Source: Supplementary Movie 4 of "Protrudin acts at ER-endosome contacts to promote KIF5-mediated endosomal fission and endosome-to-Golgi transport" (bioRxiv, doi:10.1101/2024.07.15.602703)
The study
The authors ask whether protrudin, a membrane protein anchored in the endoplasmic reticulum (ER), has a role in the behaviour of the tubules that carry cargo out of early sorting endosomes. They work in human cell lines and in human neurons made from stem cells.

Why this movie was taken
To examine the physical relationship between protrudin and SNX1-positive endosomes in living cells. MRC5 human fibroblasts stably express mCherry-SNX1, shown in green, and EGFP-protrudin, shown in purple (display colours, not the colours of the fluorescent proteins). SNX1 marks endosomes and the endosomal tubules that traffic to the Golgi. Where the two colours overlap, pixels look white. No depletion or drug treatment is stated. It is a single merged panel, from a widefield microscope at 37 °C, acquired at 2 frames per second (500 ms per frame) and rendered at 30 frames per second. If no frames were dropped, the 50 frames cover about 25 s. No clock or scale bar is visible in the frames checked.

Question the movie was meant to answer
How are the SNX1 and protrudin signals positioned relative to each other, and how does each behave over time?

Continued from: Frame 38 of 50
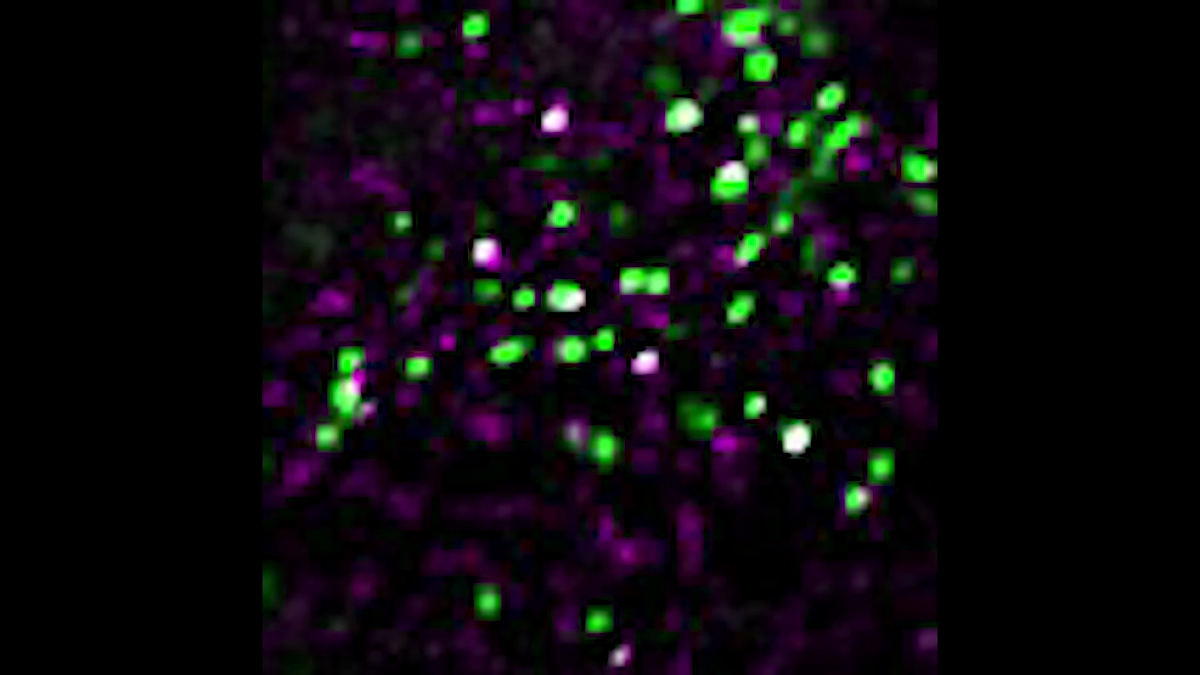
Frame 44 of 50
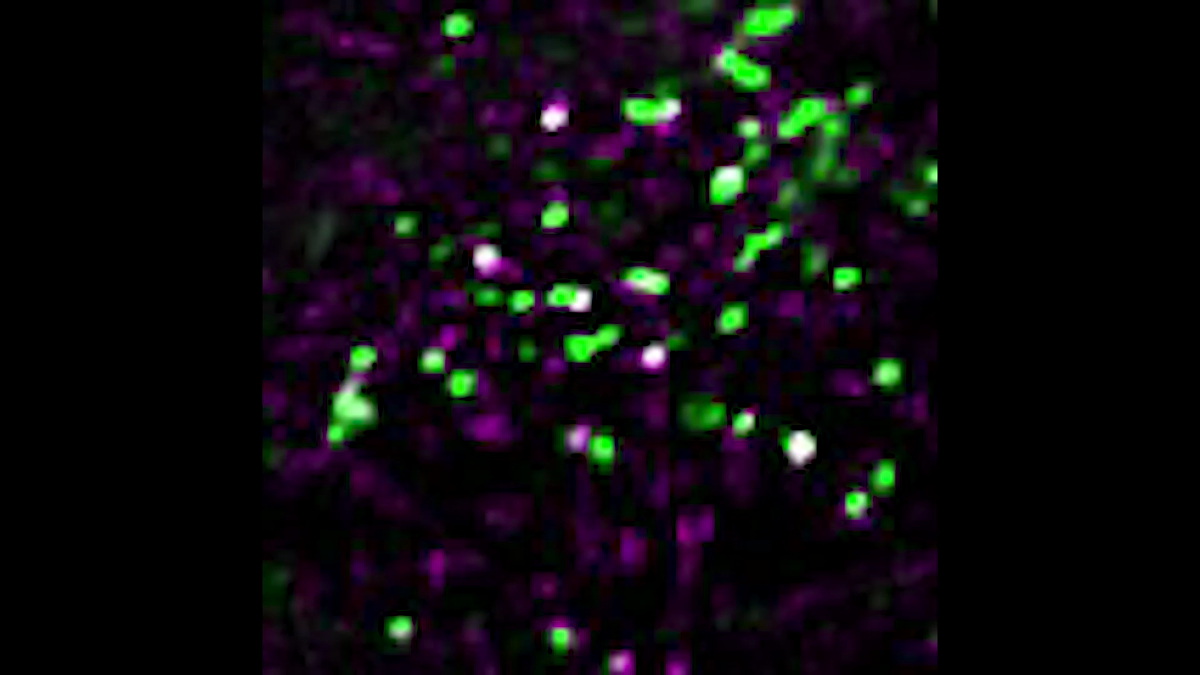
The overlap seen at frame 38 was most likely docking rather than fusion. The rounded body resolves within 0.5 s into a protrudin-rich part and a protrudin-poor part, which stay pressed together. Over the next 2.5 s the protrudin-rich part swings from one side of its partner to the other, so the rounded profile was probably the pair overlapping in projection. One endosome carrying a rotating protrudin domain remains possible. Either way, protrudin follows a particular piece of membrane.

To the right, a bead and its neighbour merge into a narrow SNX1 tubule-like profile that persists for about 2.5 s and ends bent. Protrudin appears only intermittently at its lower end, and no break follows, so a tubule can last without strong enrichment along it.

The pair below the central row joins as its protrudin signal fades. A nearby protrudin-poor endosome runs to a left-hand neighbour over about 2 s, probably on microtubules. The compact upper-right endosome keeps its protrudin cap, again the steadier association, and the small SNX1 spot left by the link stays close to that side.

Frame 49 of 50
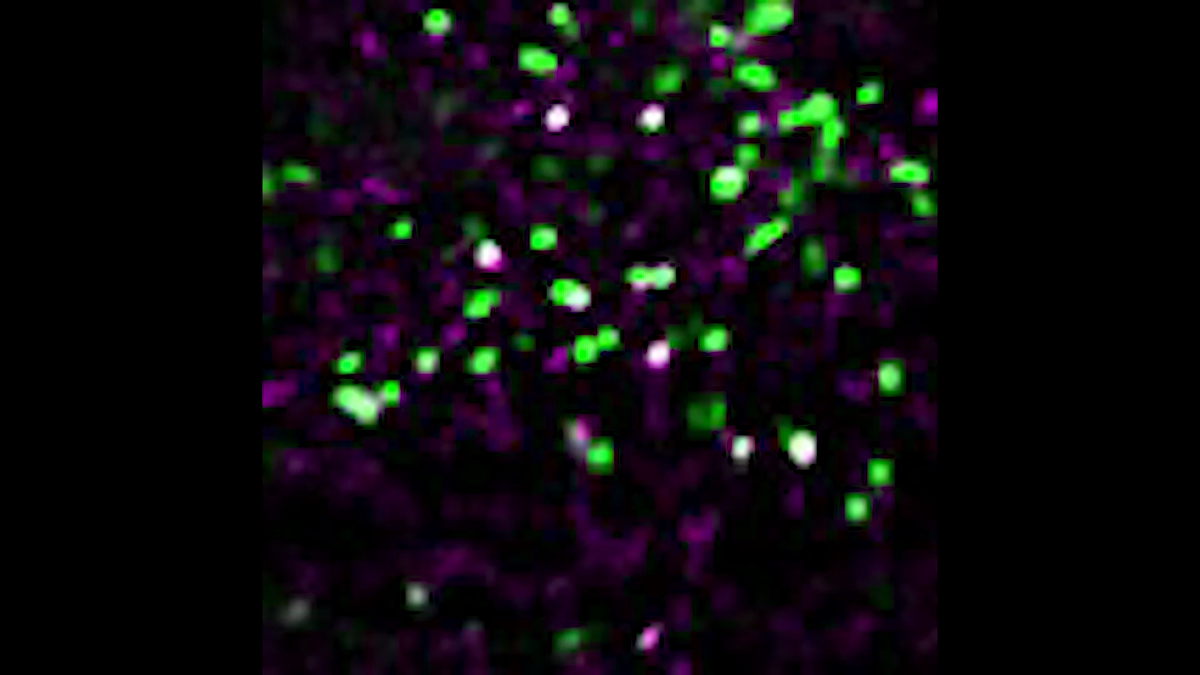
The touching pair above the central rows now comes fully apart, and protrudin stays with one member. Over about 1 s the protrudin-poor part pulls free and then keeps moving away, probably along microtubules, while the protrudin-rich part follows only a short way and stops. Because these two arrived separately before frame 38, docking and release fits better than fission, and one endosome with a rotating protrudin domain now looks unlikely. Protrudin faces the opening gap in only one frame before shifting to another side.

At upper right, the small SNX1 spot beside the compact endosome joins its protrudin-capped side and stays attached for about 1.5 s. Membrane can therefore rejoin there as well as leave, or the spot was never fully detached.

Two protrudin-poor beads at the left end of the central row join and stay together for about 1 s. The far-left cluster compacts, then shows an SNX1 lobe on its inner side, with protrudin mainly over the body. To the upper right, a protrudin-poor SNX1 arch lengthens almost to the narrow tubule below, suggesting tubules or aligned endosomes. Protrudin thus associates durably with a subset of SNX1 endosomes, often asymmetrically; any role in fission remains unproven here.

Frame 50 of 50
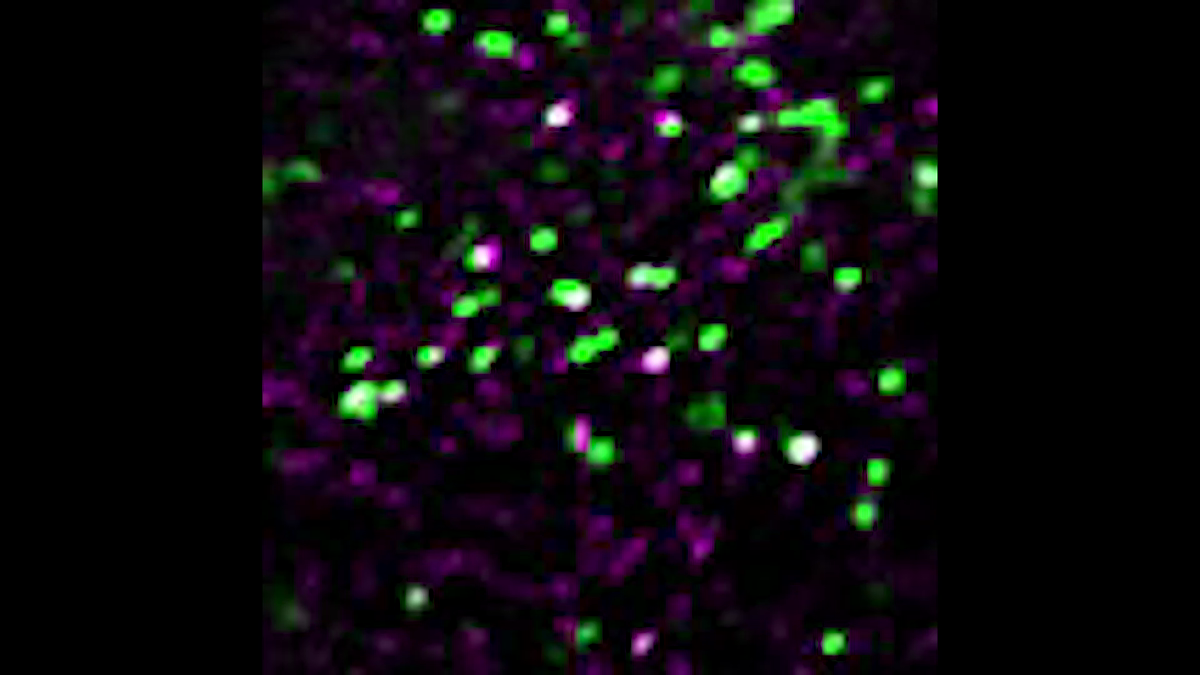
SNX1 membranes in the upper-right arch continue to redistribute, probably as a tubular network or a chain of endosomes. Within 0.5 s the arch's bright SNX1 signal gathers into its upper bar while the descending limb dims, yet a faint, bent SNX1 trail nearly bridges to the tubule-like rod below. Little protrudin follows it, so SNX1 membrane can extend or align without obvious enrichment. A thin tubule entering focus could look the same.

The two former partners near the top move in opposite directions. The departing one runs on with a small protrudin focus behind it; the protrudin-rich one hops the other way, again with protrudin behind. This repeats the direction-dependent lag, which favours sequential channel capture.

Protrudin now overlaps the far-left cluster's inner lobe, not just its body. In the upper central pair it concentrates again on the left bead after spreading across both, so its position fluctuates rather than moving on. The two beads that joined just left of the central row are lobed again without visibly breaking, as expected for loosely docked endosomes. The movie ends with durable association on some endosomes, local protrudin position still changing, and fission control unproven.

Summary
SNX1-coated endosomes sort cargo by drawing membrane into tubules, while ER-anchored protrudin may link some of them to the ER. Over about 25 s, SNX1 endosomes moved in short runs, probably motor-driven, and repeatedly met, lengthened and parted. Protrudin trailed fast runs and rejoined when they ended, so that lag probably reflects sequential channel capture. The two-lobed lower-right structure had separated by 4 s, both parts carrying protrudin. Around 6 s, an endosome left of centre probably released an SNX1 tubule; protrudin stayed with the parent as the piece moved away by 8 s. At 8 s a central profile narrowed with protrudin at its neck and was in two by 8.5 s. At far left, a protrudin focus held its place after an SNX1 bead left it at about 9.5 s. The long upper-right endosome kept its protrudin domain while extended and after becoming compact by 15.5 s; an SNX1 link then joined its capped side to a neighbour from 16 s and condensed into a separate spot by 18 to 18.5 s. A pair overlapping at 18.5 s proved to be docked, separating by 24 s with protrudin on one member. Fission was never resolved directly.

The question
Protrudin concentrates on or beside a subset of SNX1 endosomes, overlapping them broadly or capping one side, while others carry little. About a third of SNX1 spots carry clear protrudin, a level reached by under 4% when one image is rotated, so chance overlap does not explain it. The association lasts through movement and shape change (frames 1, 9, 22, 38 and 50), although the domain can shift or fade. In the fastest steps protrudin lies behind SNX1 about 80% of the time and ahead about 9%; no comparable lag appears at rest. The movie answers the positional question clearly at widefield resolution, but proximity is not proof of contact. Protrudin lay at or beside a possible break in a few cases (frames 17 and 34) and not in others (frames 21 and 27). Without depletion the movie cannot test a role in fission.

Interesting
1. Protrudin-rich and protrudin-poor SNX1 endosomes coexist. They may differ in maturation, perhaps in Rab7 or PI3P, both of which protrudin binds on late endosomes (PMC10356898). The difference is clear, its cause a guess. Imaging Rab5, Rab7 and PI3P probes, with endogenously tagged protrudin to exclude expression effects, would test this.

2. Protrudin stayed with the parent body while the probable released tubule carried little (frames 13–17), and lay at the neck of the central profile just before it parted (frame 17). In MRC5 cells, over 80% of SNX1 tubules in areas of resolvable ER broke where they crossed an ER tubule (PMC5412567), so protrudin could be on the ER at such sites. Confidence is low: a few candidates, with no membrane neck resolved. Faster super-resolution imaging with cargo and ER markers, scoring many events, then protrudin depletion and rescue, would test it.

3. The upper-right endosome kept a protrudin domain as its SNX1 arm extended and apparently retracted (frames 17–38). In MRC5 cells, tubules that collapse back without breaking probably represent failed fission (PMC5412567), so a stable contact might hold membrane without cutting it. I am fairly sure of the persistence, less of the retraction, since tilting could mimic it. Volumetric imaging and protrudin mutants lacking VAP or lipid binding would help.

